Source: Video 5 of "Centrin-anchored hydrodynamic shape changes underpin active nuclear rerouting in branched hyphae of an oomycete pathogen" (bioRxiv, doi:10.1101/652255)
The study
The authors use time-lapse imaging of fluorescently labelled nuclei in the oomycete plant pathogen Phytophthora palmivora, during cyst germination, plant infection and growth in culture, to ask how nuclei behave in this organism compared with those of filamentous fungi.

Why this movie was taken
It is part of the basic description of nuclei in mycelium grown without a plant, on a V8 agar plate flooded with water. No drug is applied. Hyphae are coenocytic (no cross-walls), so many nuclei share one cytoplasm. The transgenic strain LILI-td-NT expresses tdTomato in the cytoplasm (red, fills the hyphae) and mTFP1 with a nuclear localization signal (cyan, may look whitish over bright red; marks nuclei). Single panel, confocal microscopy, one frame every 4.5 s, with the clock printed from 0 to 310.5 s (frames 1 to 70). Scale bar 20 µm. The video legend calls the field a hyphal tip; the figure legend calls it axenically grown mycelium.

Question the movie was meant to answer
What do the position and shape of individual nuclei do over time, and how do nuclei compare within and between hyphal segments?

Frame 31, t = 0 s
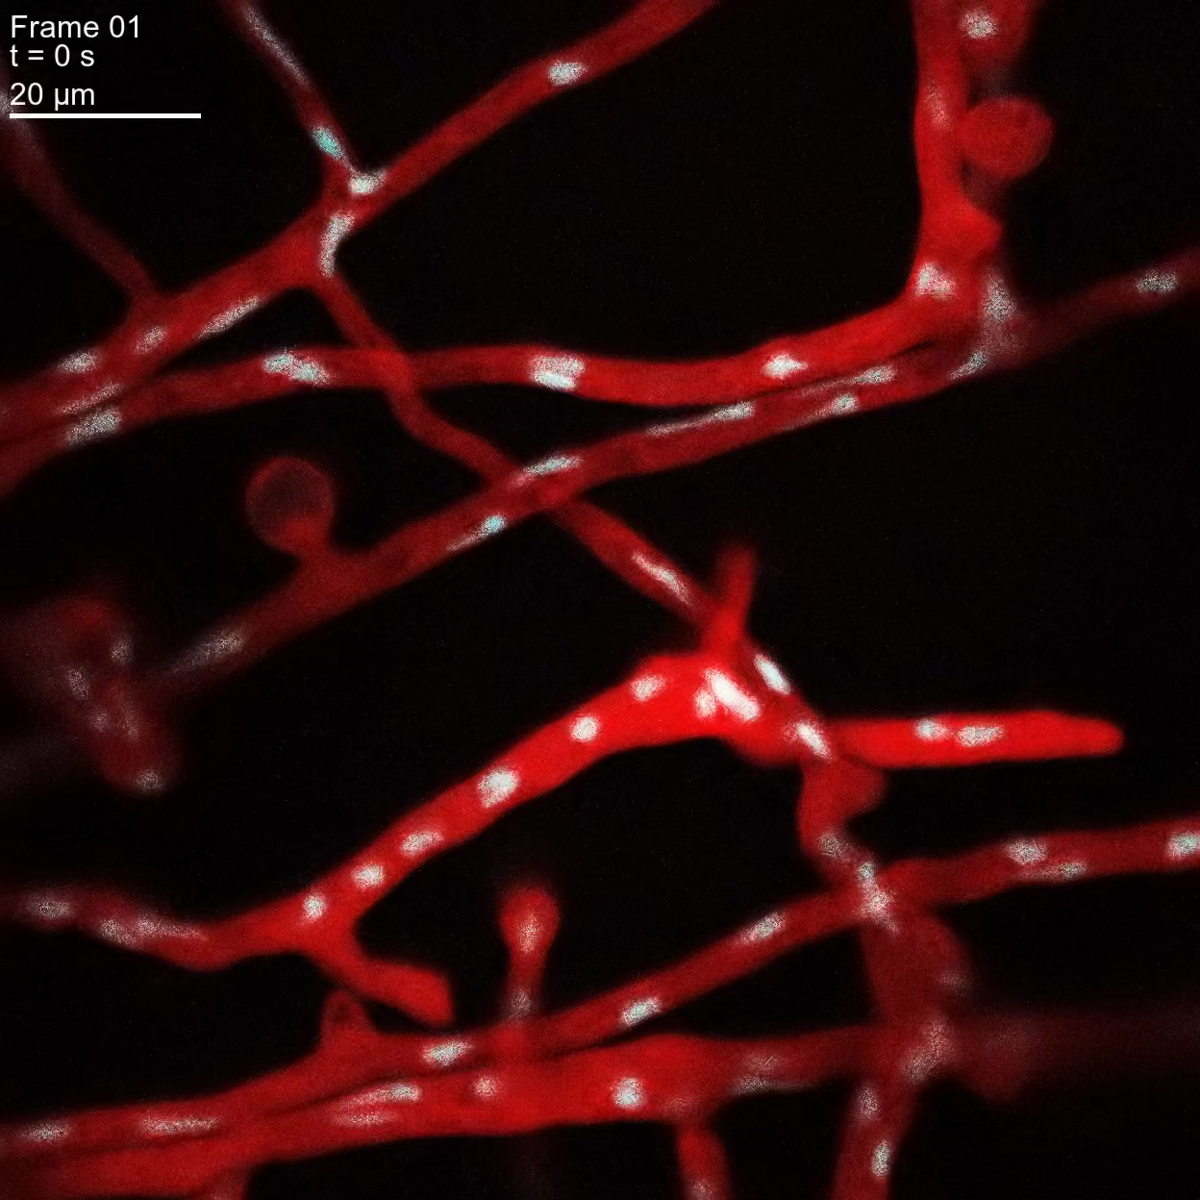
This is the vegetative mycelium of Phytophthora palmivora, a network of branching tubes in which many nuclei share one cytoplasm without cross-walls. Such hyphae normally grow at their tips, fed by cytoplasm and vesicles from behind, while nuclei are carried along by bulk flow, by cytoskeletal transport, or both. Cytoplasmic tdTomato outlines each hypha and mTFP1 reports its nuclei, so the movie can ask whether nuclei hold position and shape, and whether neighbours behave alike.

At the start, nuclei are distributed along nearly every hypha, singly or in small clusters, and their form already differs between segments. In the tdTomato-rich hypha at the centre they are mostly compact and rounded, whereas in several dimmer, narrower hyphae they are drawn out along the long axis. This could reflect stretching by flow or motor forces, squeezing against vacuoles, or smearing of moving nuclei during the scan; one frame cannot separate these. The short, tapered branch on the right has two nuclei, the leading one roughly 15 µm behind its apex, leaving a nucleus-free tip as expected of a growing hypha, though growth is not yet shown. The rounded, stalked swellings are probably young sporangia or hyphal swellings. The round ones show no clear nucleus in this optical plane, but the small pin-shaped knob holds mTFP1 in its head and more in its stalk, so at least one nucleus has probably entered it.

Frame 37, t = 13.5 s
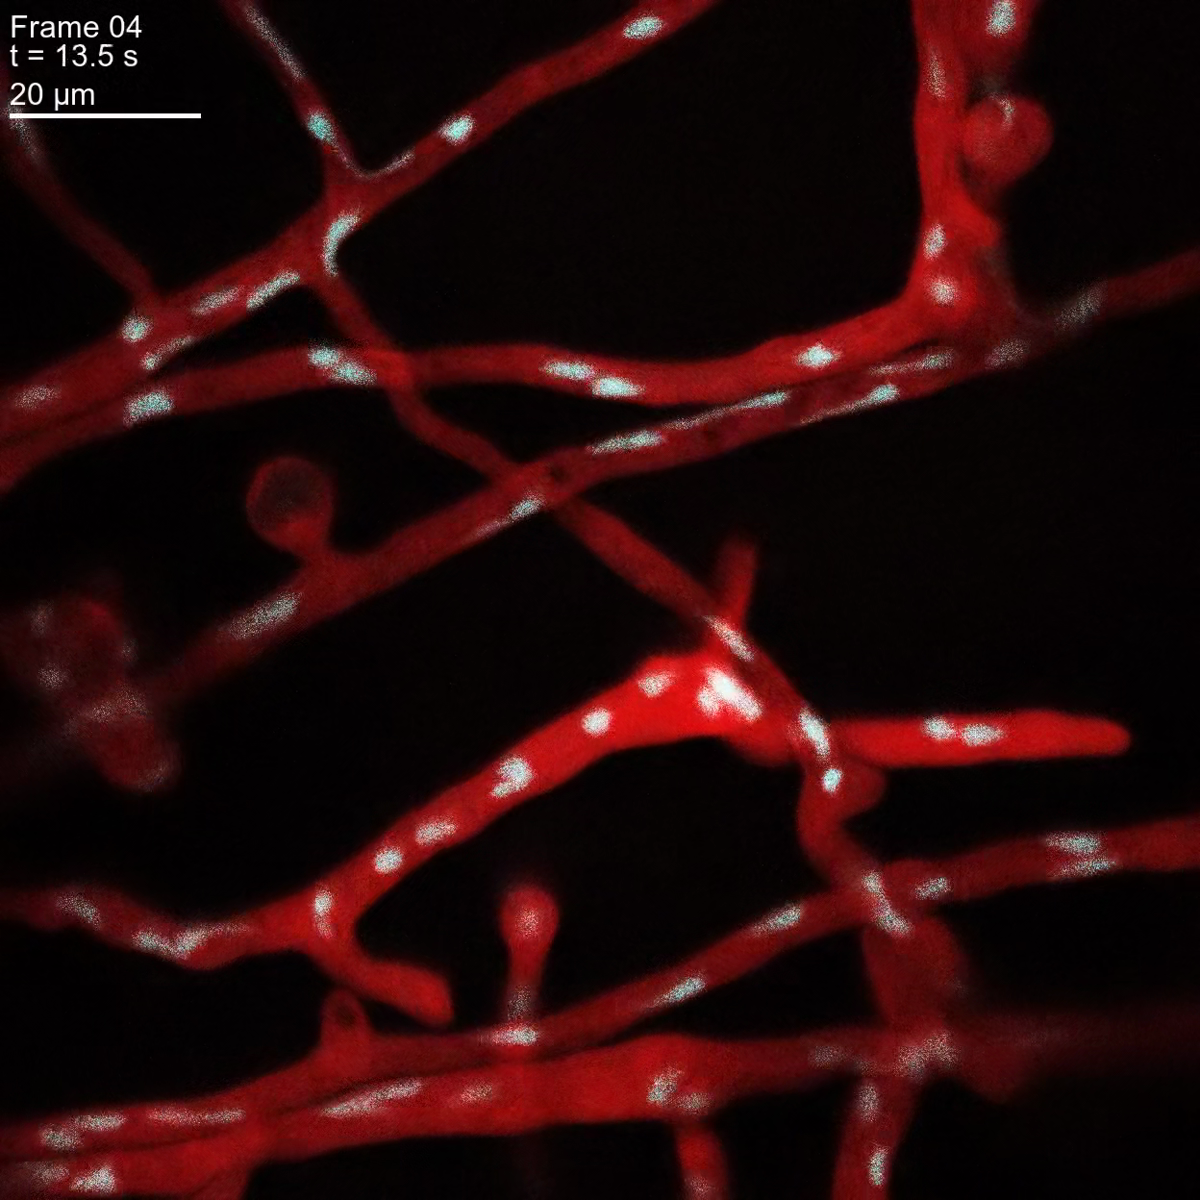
Nuclei are travelling through the shared cytoplasm, mostly in one direction within each hypha but at different speeds. In the upper hypha two nuclei advance about 10 µm (roughly 0.7–0.8 µm/s), while an elongated, bent nucleus at the branch junction behind them stays put. Tightly grouped nuclei in the curved hypha below draw apart, whereas those in the thin crossing hypha close up at its lower bend. Nuclei in the tdTomato-rich central hypha move only about 1–3 µm, and its large cluster barely shifts.

Shared direction suggests bulk flow, but unequal speeds imply that some nuclei are tethered, obstructed, in slower peripheral cytoplasm, or moved separately by motors. Scan smear is now a weak explanation for elongation, because the junction nucleus is stretched while stationary and some fast nuclei are compact. At the upper fork, a nucleus keeps its body in the side branch while a thread of it reaches round the corner along the wall of the main hypha, as if its front were pulled or swept and its rear held. The right-hand apex may have advanced just under 1 µm, too little to confirm growth.

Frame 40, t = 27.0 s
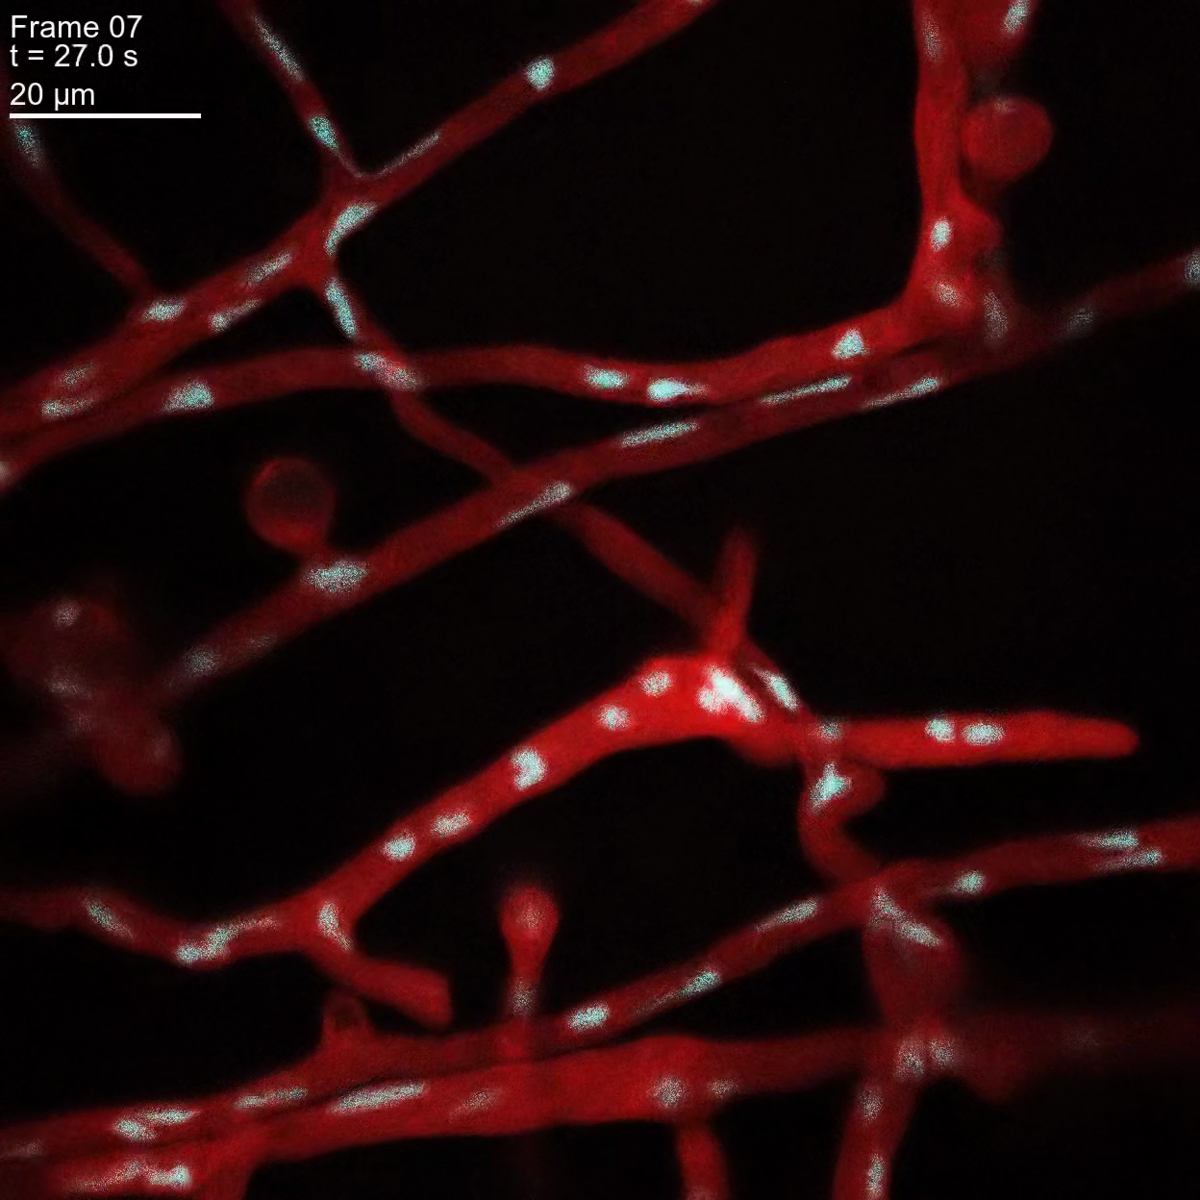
Nuclei keep streaming, and the branch junction now shows them being sorted between routes. One long nucleus behind the upper junction turns into the thin crossing hypha, travelling about 8 µm, while another ahead of it continues up the main hypha at about 0.75 µm/s. The bent nucleus at the fork shifts only slightly and straightens, so its curvature was reversible, probably imposed by wall contact or opposing pulls there. Across from it, the nucleus held in the side branch still has its body there while its thread has lengthened to about 9 µm along the main hypha, which favours pulling or drag on a nucleus anchored behind.

Queues form and disperse: in the lower thin hypha a nucleus moves about 8 µm toward a neighbour that moves under 2 µm, and at the lower bend of the crossing hypha two nuclei run together. Neighbours sharing one cytoplasm still differ several-fold in speed, again arguing against uniform flow alone.

In the tdTomato-rich hypha, a spaced train creeps about 1.5 µm toward the nearly immobile cluster. The right-hand apex has gained nearly another 1 µm, which supports slow growth (roughly 4 µm/min), yet its two nuclei barely move, so they are not advancing in step with the tip. A third, dim nucleus appears at the base of this branch, so the branch may be gaining nuclei from behind.

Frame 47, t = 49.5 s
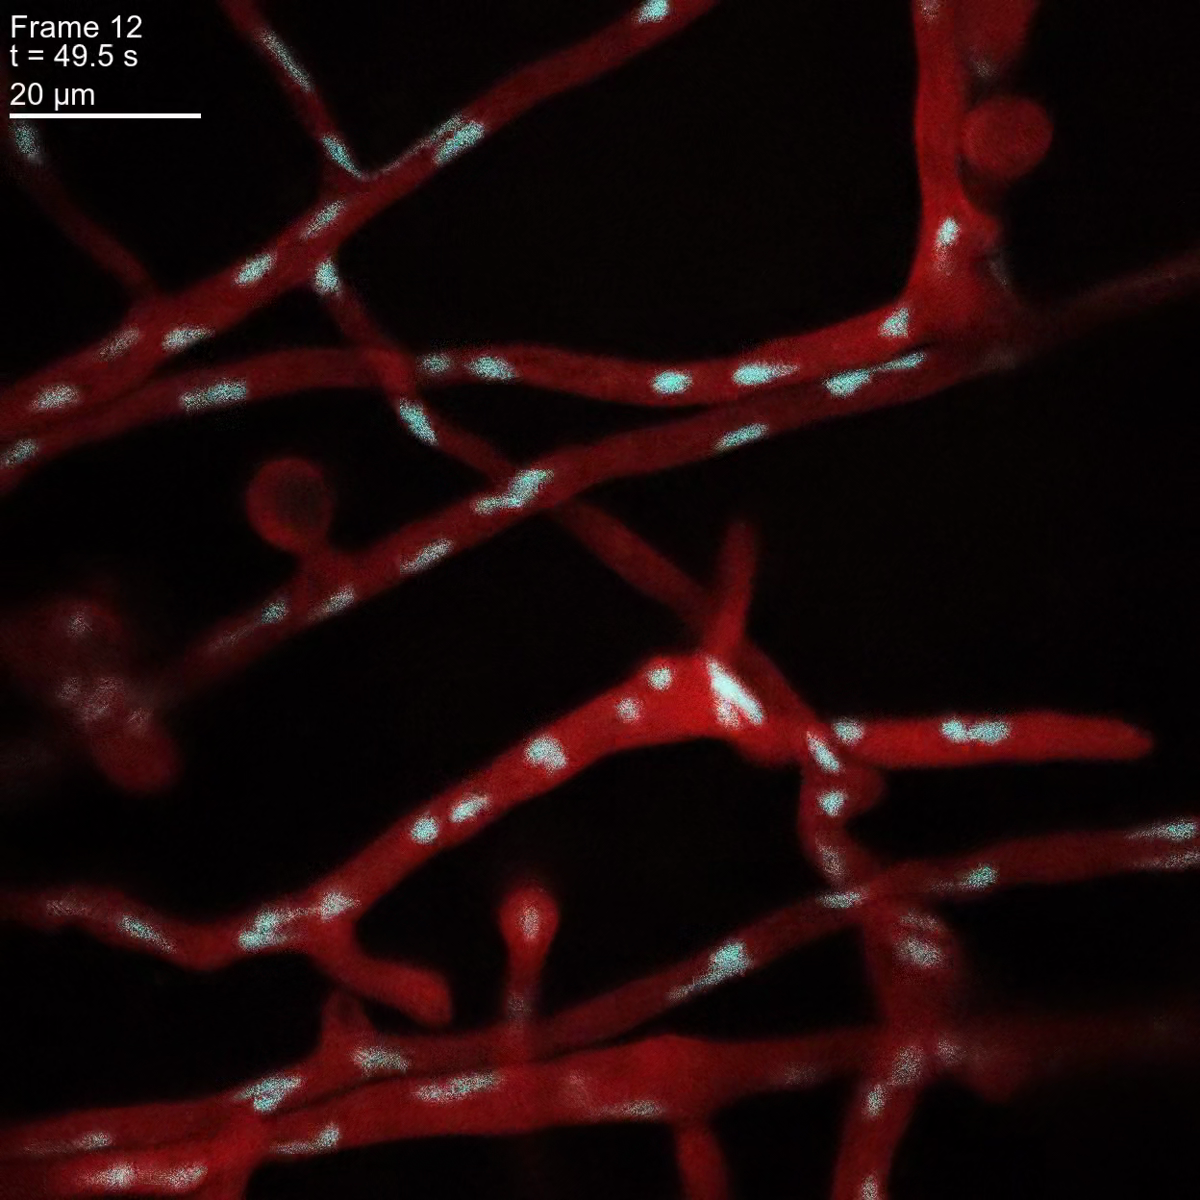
Streaming now differs sharply between segments. In the hypha carrying the round stalked swelling, three successive nuclei each advance about 20–22 µm (0.9–1.0 µm/s), so bulk flow could carry most of them. The one passing the swelling's stalk bends, then straightens. A thread-like nucleus ahead moves only about half as far and is nearly caught. At the upper junction the formerly stalled bent nucleus breaks free, travels about 14 µm and slides past the thread of the nucleus held in the side branch, whose body is still in the branch and only now nears the corner. Drag or tethering near the wall probably both slows and stretches such nuclei, while others in mid-stream pass them.

Where the crossing and curved hyphae meet, their nuclei overlap briefly and then part: a pair that came along the curved hypha continues in it, and the one that came down the crossing hypha continues there. Each keeps its own line, so the two tubes probably overlie one another rather than connect.

In the tdTomato-rich hypha, the train creeps about 2–3 µm. Its right-hand apex gains another 1.5 µm (about 4 µm/min), confirming growth, and the two nuclei behind it now shift about 1 µm, following more closely than before, with the third now clearly inside the branch.

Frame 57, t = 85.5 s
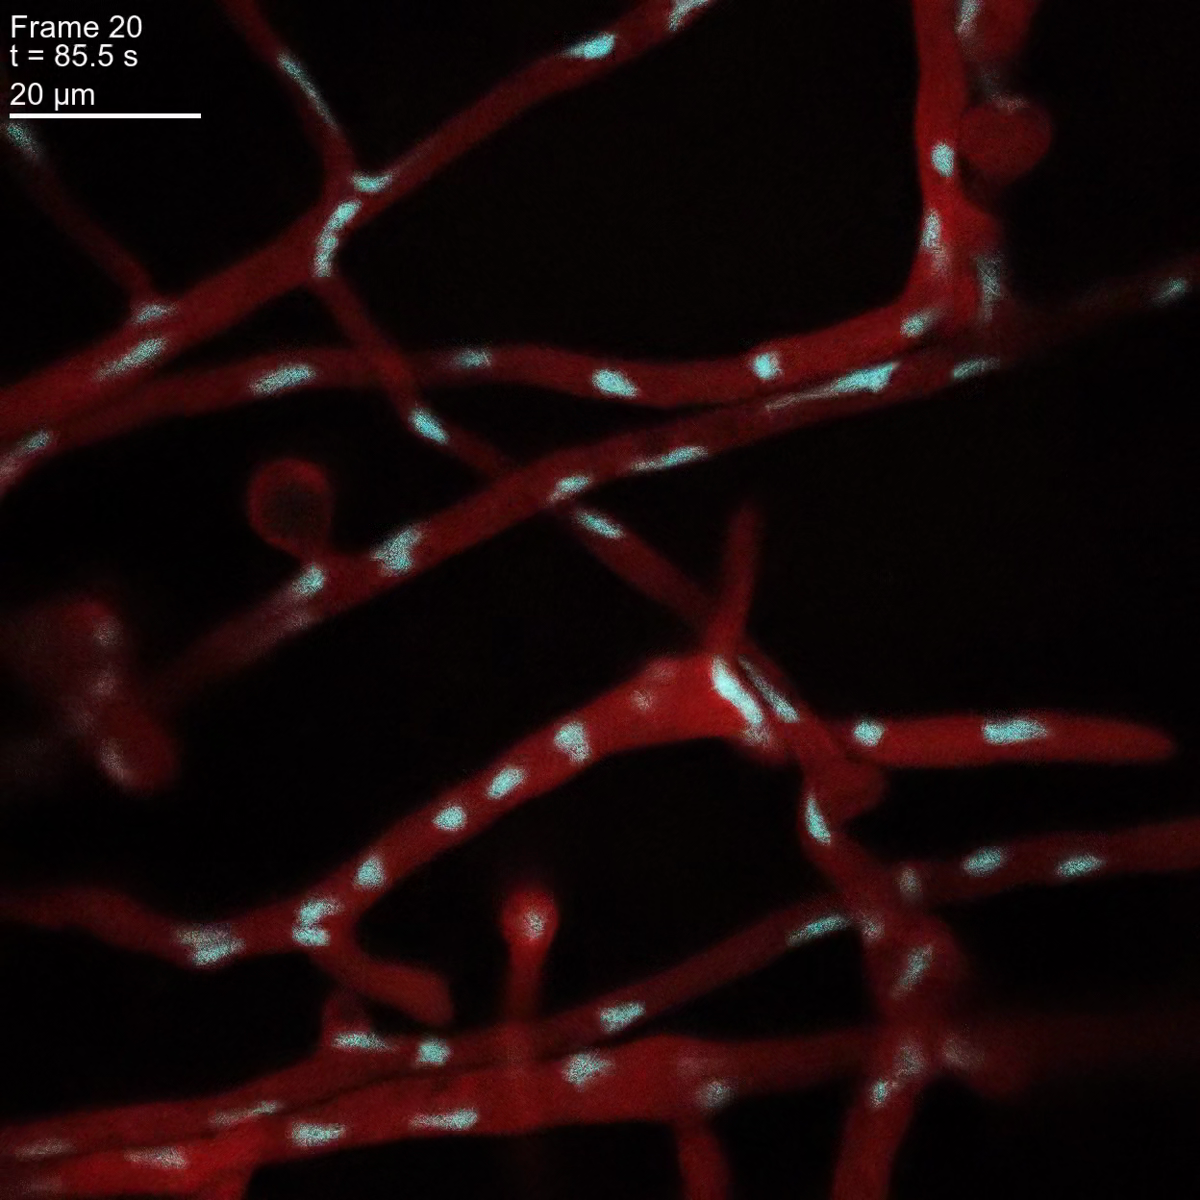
Nuclear speed proves to be changeable rather than a fixed property of each nucleus. The nucleus held at the upper fork is finally drawn out of the side branch: its body rounds the corner at about 58 s, it lies wholly in the main hypha as a thread by 63 s, then travels at about 0.75 µm/s and shortens to a compact body by about 76 s. A tether at its rear that releases, probably cytoskeletal, would explain both the long hold and the recoil.

In the hypha bearing the swelling, a nuclear mass travels about 38 µm (1.05 µm/s). It goes from compact to a teardrop trailing a thin tail that moves with it, so fast transport can itself accompany stretching; the tail may be a second, drawn-out nucleus.

One nucleus in the crossing hypha advances about 22 µm, while one farther down reverses from about 60 s and moves some 8 µm back toward it as a thin sliver, ending beside the central cluster. If that tube is continuous, one-way flow cannot account for both. A follower also passes the curved hypha without entering it, favouring overlapping, separate tubes.

The growing apex gains about 2 µm. Its nuclei advance 2–4 µm, now keeping pace, the two leading ones overlapping as one body, while the large cluster behind stays anchored.

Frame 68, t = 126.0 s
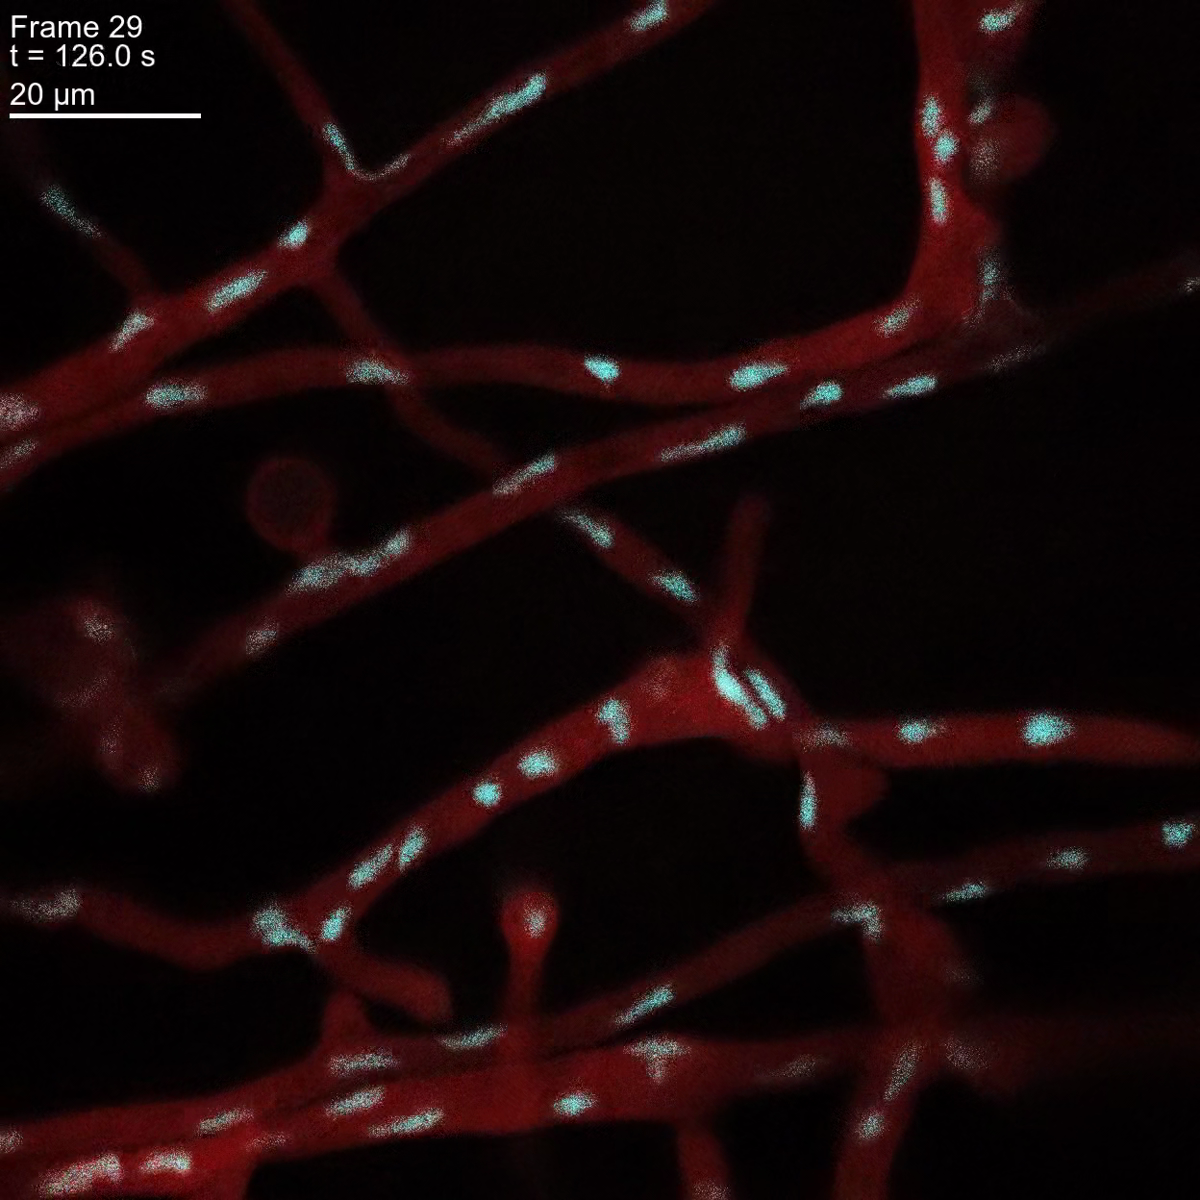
Each hypha now shows its own transport regime. Nuclei in the curved upper hypha mostly advance 14–15 µm (about 0.35 µm/s), whereas the tdTomato-rich train creeps only 4–5 µm with its spacing largely kept, suggesting a shared flow or cytoskeletal drive within each segment. In the hypha bearing the swelling, two nuclei arrive past the stalk together and part at about 95 s. One becomes compact and covers about 48 µm over the interval (1.2 µm/s), halving its gap to an elongated nucleus at about 0.95 µm/s; the other stays drawn out along the wall, nearly held until about 122 s. Fast transport therefore does not require stretching, and stretched nuclei beside the wall may experience more drag or be tethered.

At the upper fork, a nucleus delayed in the side branch ends up draped around the corner as a thread, as an earlier one was, probably drawn into the main stream while its rear is held.

A nucleus in the crossing hypha appears to re-emerge beyond the thicker hypha, further favouring separate tubes, and the one ahead advances about 10 µm. The nucleus that had drawn back makes no net progress, resting alongside the cluster.

The growing apex reaches the field edge. Its nuclei follow by 3–5 µm, and another dim nucleus slips past the anchored cluster into the branch base, so the cluster is not a complete barrier.

